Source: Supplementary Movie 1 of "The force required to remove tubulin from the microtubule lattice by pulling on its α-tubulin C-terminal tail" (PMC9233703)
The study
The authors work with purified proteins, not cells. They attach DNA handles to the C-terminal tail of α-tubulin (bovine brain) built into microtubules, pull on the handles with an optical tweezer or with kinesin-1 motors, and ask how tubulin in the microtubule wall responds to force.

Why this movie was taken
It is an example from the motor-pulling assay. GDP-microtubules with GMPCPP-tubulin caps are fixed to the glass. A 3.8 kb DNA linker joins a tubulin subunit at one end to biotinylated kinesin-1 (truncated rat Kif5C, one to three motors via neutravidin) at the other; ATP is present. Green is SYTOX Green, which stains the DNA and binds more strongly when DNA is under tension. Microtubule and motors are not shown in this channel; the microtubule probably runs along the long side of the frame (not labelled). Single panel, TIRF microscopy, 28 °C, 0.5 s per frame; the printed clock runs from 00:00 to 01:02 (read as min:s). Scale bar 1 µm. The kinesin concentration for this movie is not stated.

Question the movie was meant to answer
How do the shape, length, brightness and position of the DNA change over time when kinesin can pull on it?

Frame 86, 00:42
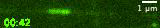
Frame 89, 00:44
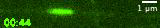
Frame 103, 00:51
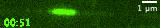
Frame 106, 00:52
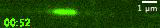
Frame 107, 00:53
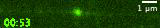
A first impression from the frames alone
The anchor fails during a long moderate load after surviving a shorter, stronger one. The DNA reaches about 2.0 µm and its brightest state in the second pull, then returns to the same anchor. In the third it stays at 1.7-1.8 µm, about a quarter dimmer, for about 10 s and then collapses to the opposite end. If extension and SYTOX signal rank the forces correctly, failure was set by time under load, or by damage accumulated over repeated pulls, rather than by peak force. For tubulin this would mean that one or a few stalled kinesins can extract a subunit simply by persisting. This is one failure, and chance bond rupture at constant rate would also allow it.

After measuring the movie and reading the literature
Tubulin anchor outlived a stronger, shorter pull
In one filmed molecule the DNA's tubulin anchor survived a short, brighter (probably stronger) pull and let go after 10 seconds of a dimmer one, which is what random bond failure would often give; the paper already reports such waiting times and finds no evident memory of earlier pulls.

What cannot be tested comes first. This is one molecule with one failure. Force is not calibrated and tubulin is not visible, so the movie cannot separate time under load, accumulated damage and chance.

What is seen: kinesin stretches one DNA linker three times. Twice the motor end lets go and the DNA springs back. The third time the anchor end lets go and the coil is carried away. The second pull was bright for 2.5 s; the third lasted 10 s. Every peak frame of the second pull is brighter and longer than every frame of the third, in green and unclipped red and with three choices of background (ratio about 0.75). Coil brightness is stable, so bleaching is not the reason.

Measurements against a stronger reading: the first and third pulls cannot be ranked. One background made the first look brighter, others make them overlap, and late in the third the DNA is slightly longer. The third pull also was not steady; it crept up by about a fifth.

What it means: a bond that breaks at random, faster under more force, often survives a short strong pull and fails in a longer weaker one. With the authors' 8.8 s decay time, surviving the second pull had a probability of 0.41-0.75, and the third carried about 46-61% of the total risk (concentration and force difference assumed). Fatigue is not needed. The failing pull is always last, so order alone is no evidence.

The source has the larger test. Fig. 5b is this kymograph with time to rupture marked. Fig. S6a shows roughly exponential rupture times, with the shortest bin low and left out of the fit. The caption of S6d reports no difference between linkers stretched once and repeatedly (p = 0.24; I could not see the panel), given in answer to a reviewer who asked about prying. The authors also argue that one to two kinesins suffice.

Movie 2 offers no repeat (0 of 1): each of its two linkers was pulled once, and both failed while bright or brightening.

Which bond broke remains inferred. No fragment above about 5% of the DNA stayed at the anchor, which argues against a mid-linker cut, not against a failed hybrid, a failed chemical link or a cut close to the anchor.

Verdict: real observation, ordinary explanation, already covered in the source apart from the load ranking in this one example.

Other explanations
1. Damage or partial unfolding carried over from earlier pulls (about 7%). For: failure came third. Against: the failing pull is always last; S6d null; the anchor rested about 16 s between recoil at frame 50 and the next pull. A null does not exclude a small effect.
2. Pull 3 was truly as strong as or stronger than pull 2 (about 5%). Against: green, unclipped red and length all rank pull 2 higher in every frame of its peak. For: no force calibration; green clipped; partial detachment or dye kinetics could distort the proxy, though pull 2 reached more signal in less time.
3. The link that broke was not tubulin-lattice (about 25%, overlapping with the main account): the 40-mer hybrid, the chemical attachment, or photocleavage within about 0.2 kb of the anchor. Nothing larger than about 5% of the DNA remained. In the tweezer controls tubulin tethers broke at lower force than DNA-only tethers (n = 48 and 37), but distributions overlap widely. The non-biotinylated-motor control shows that motors cause DNA loss, not which bond failed.
4. Drift, bleaching or splicing: rejected; anchor position shifts by about a pixel and coil brightness is stable.

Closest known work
Nearest: PMC9233703, the source (opened in passages). Same molecule plotted, waiting-time distribution, no-memory test, and 1-2 motors sufficing. Left as new: only the remark that, in this one molecule, the failing pull was dimmer than one it survived.
PMC13384492 (opened in passages): kinesins stall for seconds on stretched DNA; about motor release, not anchor failure.
PMC7611741 (opened in passages): walking motors remove lattice tubulin; no known load on one subunit.
PMC4557362 (opened in passages): binding of SYTOX Green and related dyes rises with DNA tension; basis for ranking, not a calibration here.

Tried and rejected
'Weakest of three pulls': withdrawn, because pulls 1 and 3 overlap once the background is taken from the same frames. First fragment test: withdrawn as circular and redone with injected signal. Bleaching as cause of the ranking. Clipping as cause (red agrees). Movie 2's left linker as a second weak-load failure: it brightened first. Reading fatigue from pull order: the failing pull is always last. A search for history dependence of tubulin extraction returned no other direct study among the titles shown.

